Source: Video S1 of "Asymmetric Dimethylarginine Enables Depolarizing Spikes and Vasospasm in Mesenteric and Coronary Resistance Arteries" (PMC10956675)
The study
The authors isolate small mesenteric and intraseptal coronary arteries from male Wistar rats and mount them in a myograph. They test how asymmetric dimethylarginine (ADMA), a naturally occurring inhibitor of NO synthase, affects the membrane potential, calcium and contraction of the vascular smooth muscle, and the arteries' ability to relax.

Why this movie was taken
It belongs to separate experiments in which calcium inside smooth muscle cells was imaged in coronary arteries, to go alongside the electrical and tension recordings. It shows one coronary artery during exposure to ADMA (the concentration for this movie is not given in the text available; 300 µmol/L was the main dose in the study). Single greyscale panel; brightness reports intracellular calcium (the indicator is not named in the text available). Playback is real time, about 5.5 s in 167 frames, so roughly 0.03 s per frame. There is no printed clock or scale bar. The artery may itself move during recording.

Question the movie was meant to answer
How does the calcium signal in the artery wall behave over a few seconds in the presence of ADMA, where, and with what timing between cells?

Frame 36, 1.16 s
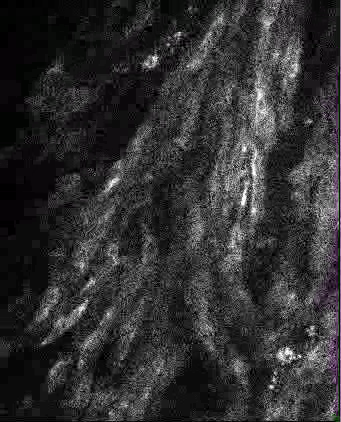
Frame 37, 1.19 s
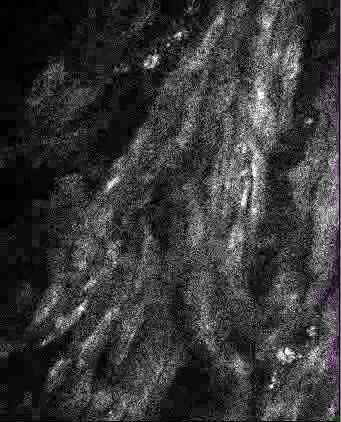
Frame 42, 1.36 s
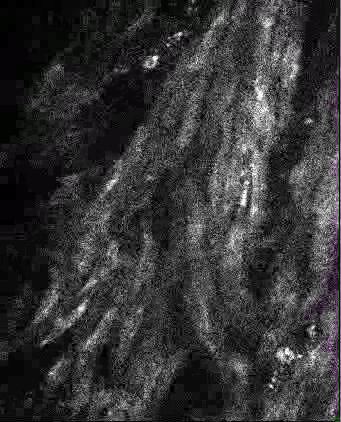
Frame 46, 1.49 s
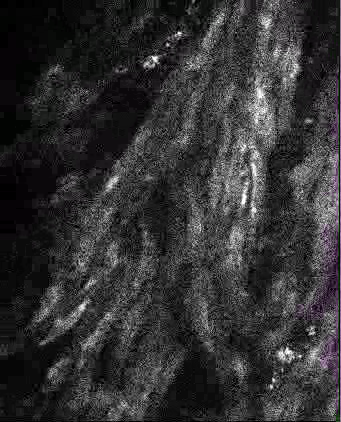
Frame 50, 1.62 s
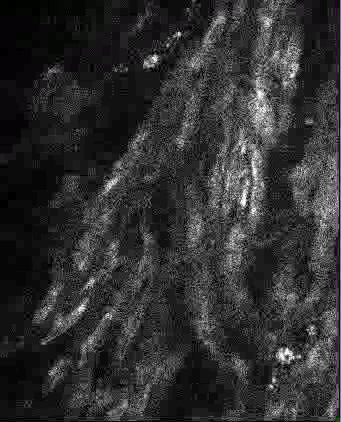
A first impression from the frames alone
Rhythmic calcium flashes shared by the whole wall in ADMA. Frames: three rises of about 23% over the cells have their half-rise at 1.17, 2.70 and 4.29 s, within about 10 ms across most of the field, and decay over about 0.5 to 0.6 s. Established: store-release waves at tens of micrometres per second keep each cell's own timing, whereas gap junctions can share action potentials. Inference: the muscle is behaving as one electrically excitable sheet with a pacemaker at about 0.6 to 0.7 per second, opening voltage-gated calcium channels. A naturally occurring NO synthase inhibitor putting an artery into this mode would matter for vasospasm. The movie has no period before ADMA, so cause is not shown.

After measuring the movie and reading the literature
Artery muscle flashes calcium in unison
In one rat heart artery recorded in the natural NO-synthase inhibitor ADMA, nearly every measured patch of the wall (134 of 142) showed three clear calcium flashes about 1.5 s apart and within a few hundredths of a second of each other, flashes that the source paper already reports and says become more frequent, not first appear, with ADMA.

The limits come first. This movie has no voltage trace, no blockers and no period before ADMA, so it cannot by itself show an electrical cause or an effect of ADMA. It is one artery.

What is seen is solid. Three complete calcium flashes, and the tail of an earlier one, raise fluorescence by 23-25% at intervals of 1.53 and 1.60 s, with an upstroke of one to three frames and a decay constant mostly 0.43-0.69 s. Of 142 tissue patches, 141, 136 and 140 rise above three SD of their own baseline in the three flashes, and 134 do so in all three. Displacement is at most about 0.25 pixel, bright debris changes 0-6% and codec keyframes fall elsewhere. The first reader's times and amplitudes hold. '10 ms' describes the middle of the patches; the 5-95% spread is 35-46 ms, partly noise.

Such timing argues against unentrained store-release waves and fits spikes shared by coupled muscle. That is inference here. It rests on other arteries: ADMA-evoked depolarizing spikes in the source paper, NNC 55-0396-sensitive coronary spikes after L-NAME, and gap-junction spread of calcium spikes in mesenteric artery. One result leaves room for store input: U-73122 stopped coronary flashes in 4 of 5 experiments.

The reading that ADMA puts an artery into this mode goes too far. The Figure S3 legend describes flashes before and after ADMA, more frequent after, n=7. Small spikes were present in 10 of 19 myogenic arteries before it, and unstimulated coronary arteries flashed at 1.00 Hz in the group's neuropeptide Y study, faster than the 0.62-0.65 Hz here. The evidence supports 'ADMA increases', from the paper and not from this movie.

A weak extra: the bottom of the field leads the top by about 10-17 ms in 3 of 3 flashes. Against conduction, the lag is unclear on the left and absent or reversed in the decay, and firing order repeats poorly. A calcium foot is clear before only one of three flashes. Neither supports a pacemaker.

The source paper reports and plots these flashes in Figure S3; I read the legend but could not open the image. Whole-field synchronised flashes are already described by the same laboratory. The finding is real, and ordinary for this preparation. Faster recording with the field rotated, together with membrane potential, would settle the lag.

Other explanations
1. Store-release waves entrained between cells, about 8%. For: U-73122 abolished coronary flashes in 4 of 5 experiments in the NPY study, so PLC/store input can matter. Against: unentrained waves at tens of micrometres per second (established) would take seconds to cross the field; measured lag is about 17 ms. Blocker test needed, cannot be run.
2. Motion or focus twitch, about 2%. Against: shift at most about 0.25 px, puncta change 0-6%, amplitude maps similar between flashes (r 0.58-0.64). Pure z motion not fully excluded.
3. Lamp, gain or codec step, about 1%. Against: puncta nearly constant, keyframes elsewhere.
4. Common endothelial or neural drive, about 4%. Not tested here; in mesenteric artery spread persisted without endothelium.

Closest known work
PMC10956675 (source, opened): the same flashes in the same kind of artery, plotted before and after ADMA; timing between cells not stated. PMC10953346 (opened), nearest independent description: same lab and camera, 'whole-field synchronised Ca2+ flashes' in mesenteric artery, and flashes in unstimulated myogenic rat coronary artery at 1.00 Hz, raised to 1.32 Hz by NPY; differs in agonist. PMC7418934 (opened): L-NAME spikes in coronary, calcium flashes in mesenteric artery; differs in inhibitor. PMC6169741 (opened): calcium action potentials spreading at about 2.5-2.8 mm/s in mesenteric artery with TEA and BayK 8644. PMC3191278 (opened): about 0.8 Hz oscillations in rat middle cerebral artery with NO synthase and BK block. Left as new: only the millisecond spread and the weak bottom-first lag, in one movie.

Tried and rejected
Motion, gain flicker, duplicate frames, saturation and codec keyframes as causes. Independent patch events: none above about 10% of mean in 24-px blocks; smaller events would be missed. Repeatable firing order: block lag correlations between flashes only 0.18-0.32. A field-wide calcium foot before each flash, kept in my first draft for two of three flashes, is withdrawn: clear in 1 of 3 by block count. Lag in the decay phase: not the same as in the upstroke. No left-right lag above 3.3 ms. First motion script failed, rerun. Figure S3 image unavailable. Absolute times rest on 'real time' playback; acquisition was about 35 Hz and the file plays at about 30 per second, so times could be up to about 15% too long if frames map one to one.

